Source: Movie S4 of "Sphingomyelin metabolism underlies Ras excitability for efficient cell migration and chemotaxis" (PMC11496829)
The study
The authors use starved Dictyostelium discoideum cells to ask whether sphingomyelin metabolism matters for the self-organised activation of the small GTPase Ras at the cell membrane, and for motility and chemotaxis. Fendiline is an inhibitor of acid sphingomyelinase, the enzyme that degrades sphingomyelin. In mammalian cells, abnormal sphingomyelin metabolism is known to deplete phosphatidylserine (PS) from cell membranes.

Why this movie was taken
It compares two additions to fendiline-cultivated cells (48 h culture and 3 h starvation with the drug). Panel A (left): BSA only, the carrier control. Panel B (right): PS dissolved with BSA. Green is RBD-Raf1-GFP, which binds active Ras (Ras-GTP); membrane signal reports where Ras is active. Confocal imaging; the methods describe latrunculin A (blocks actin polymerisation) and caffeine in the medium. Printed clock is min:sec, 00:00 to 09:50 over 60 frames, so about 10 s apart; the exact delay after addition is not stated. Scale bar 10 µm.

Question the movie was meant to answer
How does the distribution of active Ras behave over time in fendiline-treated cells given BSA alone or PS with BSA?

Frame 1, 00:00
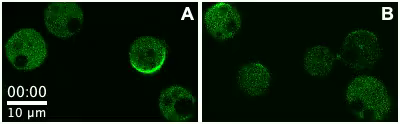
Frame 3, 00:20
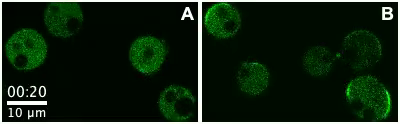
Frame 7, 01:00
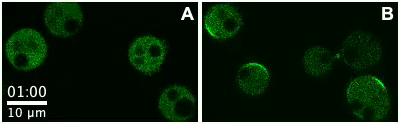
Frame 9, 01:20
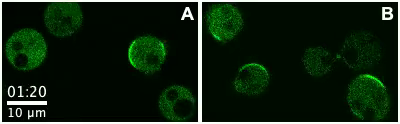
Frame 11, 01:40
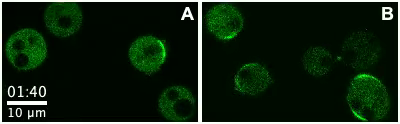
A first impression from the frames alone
Ras-GTP circulates in one direction for more than one lap instead of igniting and dying. Seen: from frame 6 the domain goes top, left, bottom, right and back to the upper right by about frames 23-25. After a pause and split on top, it takes the same route again: left (36), bottom (39), lower right (43), right (49), top (54), with an arc on the left by frames 56-60. Both laps run in the same sense, each lasts about 3.5-4.5 min, and signal is rarely absent. A vacuole does not carry the signal round, so whole-cell rotation is unlikely. Inference: this looks like a re-entrant (rotating) wave, in which the front always meets recovered membrane. The central BSA cell instead ignites, goes out, and rests. Added PS might move cells from pulsed to re-entrant behaviour by shortening recovery or slowing the front. This is one cell, and the second lap may include a new ignition.

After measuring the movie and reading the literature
Active Ras circles a lipid-treated cell twice
In one of five drug-treated amoebae given phosphatidylserine, the patch of active Ras goes round the cell edge about twice in the same direction in ten minutes, which is the travelling wave the paper itself reports as the rescue.

Tests that could not be run come first: refractory time, a spiral core (one confocal plane only), and any effect of phosphatidylserine (PS) on front speed (one usable moving cell in the BSA arm).

Dictyostelium cells with blocked actin and caffeine normally carry a patch of active Ras that runs round the cell edge. Fendiline breaks this into short flashes. The movie asks whether added PS brings the running patch back.

The first reader picked one small PS cell and said its patch goes round more than once in one sense. In 1 of 5 PS cells this is right. The rim kymograph gives 2.1 net anticlockwise laps in ten minutes, with the rim dark in only 3% of frames. Random reversal of short stretches rarely does as well (p = 0.002, about 0.015 after allowing for the choice of cell). The cell does not turn with it: vacuoles stay put while the patch passes.

'A continuous front' is only partly right. Three jumps over 60 degrees supply 0.64 lap, leaving 1.44 laps of smooth motion. Two arcs coexist at frames 10-11, and the signal almost goes out at 21-22. At stricter thresholds the path breaks into several pieces. So the first lap may include a new ignition.

The contrast with BSA is softer than stated. The central BSA cell is dark 38% of the time, yet one event travels 0.6 lap and its net is -1.3 laps, much of it from jumps. The other four PS cells do not circulate persistently.

Elsewhere, the one S1 control makes 1.7 laps and three of eight rescued S3 cells make 2.6 to 3.8; five do not reach that. None of four fendiline-only cells reaches one lap, though one of these is dark only 14% of the time. Neither of two S2 cells circulates clearly.

The paper already says this. It describes the control patch as translocating rotationally as a travelling wave, shows this very cell in Fig 6A, plots PS and BSA kymographs in Fig 6B, and counts waves in 49% of PS cells and not with BSA only. A review describes the change from continuous wave to excitation under fendiline and recovery by PS. Rotating and spiral PIP3 waves on such membranes are modelled and measured.

That PS causes the return rests on the paper's counts. Shortened recovery or a slower front is untested. The finding is sound in outline and ordinary: it is the result the movie was made to show.

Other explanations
Successive ignitions in sequence: about 30% for lap 1, under 10% for the stretch from frame 37 on. For: split arcs at 10-11 and 23, three jumps, breaks at higher thresholds. Against: low-threshold continuity, one sense throughout, p about 0.015 after correction for picking the cell.
Whole-cell rotation: under 3%; vacuoles do not go round.
Wave entering the plane from the upper or lower cap: possible for the jumps and for the widening at frames 26-33; not testable in one plane.
Shorter recovery with PS: cannot tell, not measured.
Slower front with PS: cannot tell. PS cell 1.3-1.9 deg/s; BSA cell 2.7-3.9 in three sweeps but 1.1 in a fourth; one cell per arm, 5-7 frame fits.
PS makes every cell rotate: against, 1 of 5.

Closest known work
Nearest: PMC11496829 (source, opened): same cell, same reading, counted over many cells. Left as new: only the lap count for one cell.
PMC6432713 (Fukushima 2019, opened): Ras-GTP and PIP3 travelling waves along the periphery in latrunculin plus caffeine cells; no fendiline or PS.
PMC10933043 (2024 review, opened): excitation turns into continuous travelling wave under caffeine; many fendiline cells fall back to excitation; exogenous PS recovers the wave. This is close to the first reader's 'pulsed to re-entrant' idea.
PMC11079865 (opened): models rotating and spiral PIP3 waves on spherical and adherent membranes, and says fronts take the path unexcited for longest; PIP3, no PS.
PMC8479871 (opened): measured 3D PIP3 waves with phase singularities pinned at the contact perimeter in actin-inhibited cells; no PS.

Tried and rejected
Single unbroken front for all 60 frames: only at the lowest threshold, and three jumps give 0.64 lap. Rotation in all PS cells: 1 of 5. BSA cell without net circulation: not so, -1.29 laps, though within the random-sense null (p = 0.22). Quiet fraction as a clean marker of rescue: one fendiline-only S3 cell is quiet in only 14% of frames. Slower front: one cell each. Vacuole tracking fails at frames 16-39, where contrast is weak. Two PS cells and two BSA cells touch the panel edge, and one linked PS cell has a fixed bright line at its bridge, so their counts are not trusted; the two edge BSA cells gave no usable lap count. The S3 and S2 circles were placed by eye.

